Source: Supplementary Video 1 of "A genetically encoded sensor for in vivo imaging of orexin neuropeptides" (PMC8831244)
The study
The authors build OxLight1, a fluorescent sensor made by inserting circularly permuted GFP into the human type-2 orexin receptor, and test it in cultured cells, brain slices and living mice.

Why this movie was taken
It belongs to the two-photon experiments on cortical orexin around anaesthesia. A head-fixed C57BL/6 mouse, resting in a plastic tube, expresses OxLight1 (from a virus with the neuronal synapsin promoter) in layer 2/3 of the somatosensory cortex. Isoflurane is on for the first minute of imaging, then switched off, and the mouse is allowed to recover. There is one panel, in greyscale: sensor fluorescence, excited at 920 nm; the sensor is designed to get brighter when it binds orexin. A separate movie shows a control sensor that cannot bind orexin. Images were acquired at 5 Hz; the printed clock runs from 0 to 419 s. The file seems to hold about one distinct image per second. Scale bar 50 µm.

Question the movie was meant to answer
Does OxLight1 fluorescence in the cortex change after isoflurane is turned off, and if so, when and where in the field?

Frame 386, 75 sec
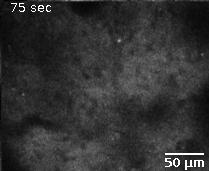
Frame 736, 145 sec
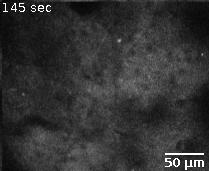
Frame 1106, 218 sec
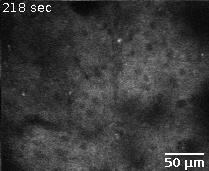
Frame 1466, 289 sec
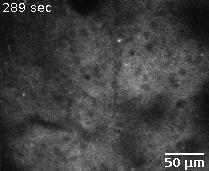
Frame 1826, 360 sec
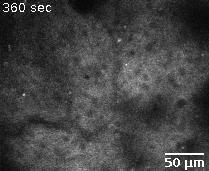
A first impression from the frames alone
Stepwise strip brightening brackets the appearance of a punctum, pointing to one tissue-shift or unshadowing event. The notes measured abrupt, reversible strip jumps at 233-235 and 242-244 s and a lasting step at about 249 s. They described the punctum separately, as a slow focus drift. In the sheets the punctum is not distinct at 240 s, is clear at 252 s and stays to the end, so its appearance brackets the lasting step. A common cause is likely: either the tissue moved between two depths or an overlying vessel stopped shading the strip. Spreading peptide is not expected to switch off within a second or to make a granule appear. The exact second at which the punctum appears cannot be read from the sheets. If it also flashes during the two brief jumps, the tissue was flipping between two positions before settling.

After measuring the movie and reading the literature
Shadow-like flicker in an orexin-sensor movie
As this one mouse wakes, a straight band of its cortex brightens and dims by about 15% within a second, which looks more like light being unblocked than like the orexin release that the paper's activity map takes it for, though no blocking vessel was seen.

What cannot be settled comes first: this movie has no vessel label, depth stack or inert fluorophore, so what shades the band is not shown. In-plane vessels did not shrink during the jumps (0 of 3), and only the left third of the band sits in a dark trough at baseline.

What is seen is clear. While the field brightens smoothly from about 190 s, an oblique band gains about 15% at 233.6-235.2 s and 242.3-243.8 s, losing it within one image both times, then gains it lastingly by 250 s, with two later partial returns. Step and jumps share a map that the slow rise does not.

The granule answers the reader's test both ways. It flashes in the jumps (39 to 55, p = 0.00035; weaker relative to background, p = 0.02), but also grows from about 209 to 330 s while the band is flat. Two processes are needed: slow drift or structural change, and the band's flicker. The reader's "one event" is not supported; "tissue shift or unshadowing" partly is.

Among causes, a whole-plane flip is unlikely because far texture does not detectably follow the jumps (z 1.4), while band texture does (z 8.1). Unshadowing explains a uniform gain in dark and bright structures (13.6% and 13.0%) and slightly sharper spots. A local bulge remains open: 2 of 6 band tiles moved slightly, 0 of 10 far ones. Orexin is less likely because the signal vanishes in under a second while evoked responses decay over 16-19 s, but clearance here was not measured. The control movie lacks the flicker (0 of 1), which cannot separate these causes.

The paper plots these events. The top trace of Extended Data Fig. 10d shows the spikes. In Fig. 6f, six of ten active ROIs of FOV7 lie on the band; all six jump by 11.5-20%, none of the other four by over 5%, and two of ten inactive ROIs by 9-11%. Fig. 6g's correlated block covers about ROIs 10-16 and leaves out 17-20. ROI10 is an exception in my measurements.

Vessel shadows in two-photon imaging are known (PMC12119086). What is left as new is one probable case within one published example of orexin microdomains. It says nothing about the other seven fields, nor against the average rise over eight fields. Vessel dye, a z-stack and a GFP reference would decide.

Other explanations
1. Local deformation or axial bulge under the band only (about 20%). For: 2 of 6 band tiles moved more than the 95% null (0.14 and 0.16 px, about 0.2 µm) against 0 of 10 far tiles; texture changes only in the band. Against: displacement tiny, 4 of 6 tiles unmoved; unequal gain in the tiles could mimic it.
2. Orexin release along the band, the paper's reading (about 15-20%). For: seen in OxLight1, not in the single control movie; sub-second activation in cells; orexin axons can be long and straight in layer 2/3. Against: vanishes within one image 2 of 2 times; bright spots sharpen; the map differs from that of the slow rise. In vivo clearance at this site was not measured.
3. Whole-plane depth flip (about 7%). For: the slow field-wide texture change from about 190 s shows drift or structural change, the likely source of the punctum's slow growth. Against: no far-texture flip; residual offset unchanged, although the movie is already drift-corrected.
4. Laser, detector or display artefact (<3%): outside-band gain is only about 4%, and the band is oblique to the scan.

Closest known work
Nearest, opened: PMC12119086, GFP two-photon imaging of mouse cortex. Same: hemodynamic occlusion gives fluorescence changes as large as those of activity sensors, and Figure 4 supplement 3A,B (read as text, not viewed) shows a putative vessel shadow brightening at locomotion onset. Different: locomotion, not waking; no reversible one-second switching reported in the passages read; no reanalysis of OxLight1. It cites Shen et al. 2012 on cells shaded by arterioles (not opened).
PMC7318612, opened: z-motion changes the brightness of small structures; closest to the punctum's slow rise. Not a band-shaped gain.
PMC8831244, opened: source, plots the jumps as orexin activity.
PMC4181491, abstract only: most dural vessels constrict during locomotion.
Left as new: one probable case of such contamination in a published orexin-microdomain example.

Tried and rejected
One event for strip and punctum: rejected; joint fit gives a strip-linked part (83±20) and a slow part (43±8). Whole-field flip: a small far-texture effect (z 4.2) disappeared with a wider margin (z 1.4). In-plane vessel shrinkage in the jumps: not found, 0 of 3. Baseline trough under the band: left third only. Off-band spread: 3.8% of pixels more than 24 px from the ridge gain over 8%, one patch at x29, y67 reaching 14%, so the effect is not a perfect line. Border rows as a motion record: not in step with jumps. Vasomotion (0.126 Hz): too few cycles. SVD jump search: weak, two isolated hits.

